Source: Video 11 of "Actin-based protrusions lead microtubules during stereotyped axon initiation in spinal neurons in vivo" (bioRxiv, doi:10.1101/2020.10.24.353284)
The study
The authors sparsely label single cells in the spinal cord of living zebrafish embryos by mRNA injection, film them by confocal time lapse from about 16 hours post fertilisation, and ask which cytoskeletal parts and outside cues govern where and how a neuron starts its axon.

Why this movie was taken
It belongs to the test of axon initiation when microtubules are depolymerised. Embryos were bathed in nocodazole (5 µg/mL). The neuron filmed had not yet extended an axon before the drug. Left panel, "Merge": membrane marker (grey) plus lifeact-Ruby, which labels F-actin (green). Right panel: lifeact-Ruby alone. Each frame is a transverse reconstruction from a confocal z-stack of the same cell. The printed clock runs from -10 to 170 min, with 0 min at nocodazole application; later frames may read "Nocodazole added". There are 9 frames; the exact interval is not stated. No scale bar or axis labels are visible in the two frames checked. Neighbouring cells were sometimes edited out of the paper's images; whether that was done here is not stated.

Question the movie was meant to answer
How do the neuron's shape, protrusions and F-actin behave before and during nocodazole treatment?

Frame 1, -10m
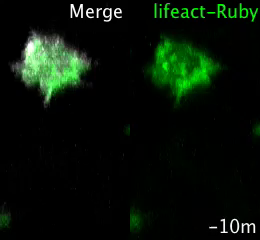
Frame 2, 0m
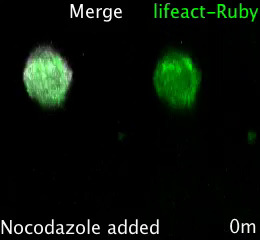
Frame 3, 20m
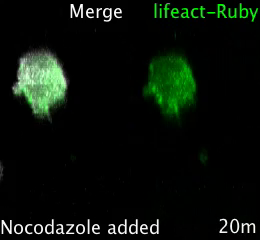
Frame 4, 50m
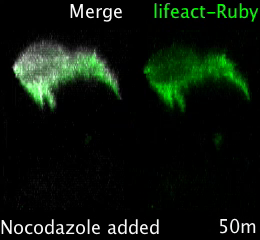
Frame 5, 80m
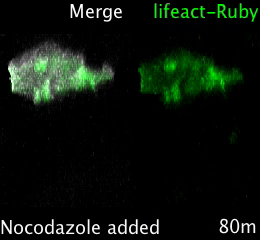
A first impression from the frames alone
The neuron returns to the same ventral site after its protrusions and F-actin pattern were erased by rounding. Seen: a ventral process at -10 min is lost in the smooth oval at 0 min. Ventral outgrowth is then present at 20 min (spike), 50 min (twin prongs), 80 min (actin-rich stumps), 110 min (ragged taper) and 130-170 min (dominant process). F-actin at 0 min was not concentrated at this edge. Known: filopodia can probe many directions before one is stabilised. Inference: the site memory probably does not reside in the protrusion or in visible actin polarity. It could be held outside the cell (matrix or ventral cue), by a local adhesion, or by a membrane or polarity mark that survives rounding. Recurrence under nocodazole makes a purely dynamic-microtubule memory less likely, but microtubules are unlabelled.

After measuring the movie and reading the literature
Drugged neuron sprouts downward again after rounding up
One young fish neuron that pulled in its protrusions when a microtubule drug was added sprouted from its lower side again in all seven later frames, but it also re-sprouted sideways, and the authors already report that such cells mostly sprout ventrally, so this cell does not show memory of a particular spot.

What could not be tested comes first. This is one neuron and one rounding event; rotation and the third dimension cannot be followed, microtubules are unlabelled, and no other movie of a treated cell is available. 'Same site' and any memory mechanism are therefore untested.

What is seen. A newborn zebrafish spinal neuron had several protrusions before nocodazole, became a smooth oval at 0 min, and showed ventral outgrowth in all seven later frames, at 78-115 degrees where 90 is straight down. That part of the observation is confirmed.

The site is looser than claimed. The ventral tip ranges over about 6 um in a cell 12 um wide when round, although seven of eight tips lie within 2 um of the soma midline. The right side, which also protruded beforehand, sprouts again at 50-130 min and carries the longest process at 50 and 80 min. The paper's second treated cell gives no obvious return to one site either, but its image may be trimmed.

The actin statement needs care. Lifeact sits about 4 pixels ventral of the membrane signal on both faces of the round cell. The ventral/dorsal ratio at 0 min falls from 2.4 uncorrected to 0.74 at 4 pixels, and the corrected measure misses small ventral processes at 20 and 110 min. What is robust is relative: at every one of 14 settings, 0 min is the least ventrally enriched of the nine frames. A weak actin mark is not excluded.

Memory is not needed. Under nocodazole 29 of 40 plotted transient protrusions and 16 of 16 nascent axons were ventral. With that bias, ventral outgrowth in the first four frames after rounding has a chance of roughly 0.28 to 0.73. Two untreated cells show the same baso-ventral tendency. But bias and retained polarity predict the same picture here.

The microtubule argument is weak in time. EB3 comets are gone by 30 min and the array is disrupted by 45 min. The first ventral spike is at 20 min, so microtubules may still have been present (inferred).

The preprint reports complete retraction in 45 of 54 cells and mostly ventral re-sprouting, inferring a continued response to ventral cues. The published version gives both options, ventral cues or maintained polarity, and suggests tissue curvature. Only a within-cell, before-and-after comparison in three dimensions remains new, and this movie does not supply it. I score the finding low: real ventral recurrence in one cell, unproven as a site, already in the source as a population result.

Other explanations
1. Intrinsic polarity kept through rounding (membrane domain, adhesion, cortical mark): about 20%. For: authors list maintained polarity as an option; tips mostly near the ventral midline. Against: no marker; sideways processes recur.
2. Microtubules carried the site across rounding: about 5% as full explanation, not excluded. Smooth cell (0 min) and first spike (20 min) precede the authors' measured times of loss, EB3 comets gone by 30 min and array disrupted by 45 min. Those are times by which loss was seen, not its onset. The 0-20 min recurrence therefore cannot argue against microtubule memory. Ventral outgrowth at 50-170 min is after loss, but could be seeded by the 20-min spike.
3. Fine processes or retraction fibres below detection at 0 min: possible. None seen in a stretched view or in faint signal outside the outline, but resolution is limiting.
4. Imaging artefact: unlikely for protrusion direction (membrane-channel outlines; axial blur would lengthen dorsal and ventral alike). Applies to apparent ventral actin through the channel offset. Trimming of the straight left edge from 80 min by removal of neighbours is inferred; editing is stated only generally.

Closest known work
PMC9638849 (EMBO Rep 2022; opened): published version of this study. Same cell and experiment; states that cells 'can either still respond to ventral cues or else maintain their polarity in the absence of microtubules', nearly the first reader's interpretation, and offers curved tissue architecture as an alternative. Left as new: only the within-cell question, whether position after rounding matches position before it, which this movie does not answer.
PMC3087191 (opened as passages): laminin contact orients retinal ganglion cell axon emergence in vivo; same idea of an external site cue, different neuron and basal direction.
PMC4931277 (opened as passages): zebrafish V2 progenitor shape biases daughter fate despite mitotic rounding, through DeltaC localisation; memory through rounding, but of fate, not protrusion site.
PMC1636330 and PMC5290330 (search abstracts only): oriented retinal ganglion cell polarisation; neuroepithelial basal process regrowth after division.

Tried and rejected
Raw ventral lifeact asymmetry at 0 min as a hidden actin mark: not supported, because the value runs from 2.4 to 0.4 with channel shifts of 0 to 6 px and is the lowest of nine frames at each; not disproved either. Laminin as the ventral cue: rejected, bias persists without it. Panel misalignment as cause of the offset: rejected, merge green and lifeact panel register within 0.6 px. Background specks as rotation landmarks: unusable, few and the field shifts. Four searches for protrusion-site memory through rounding found no direct match; limited coverage.

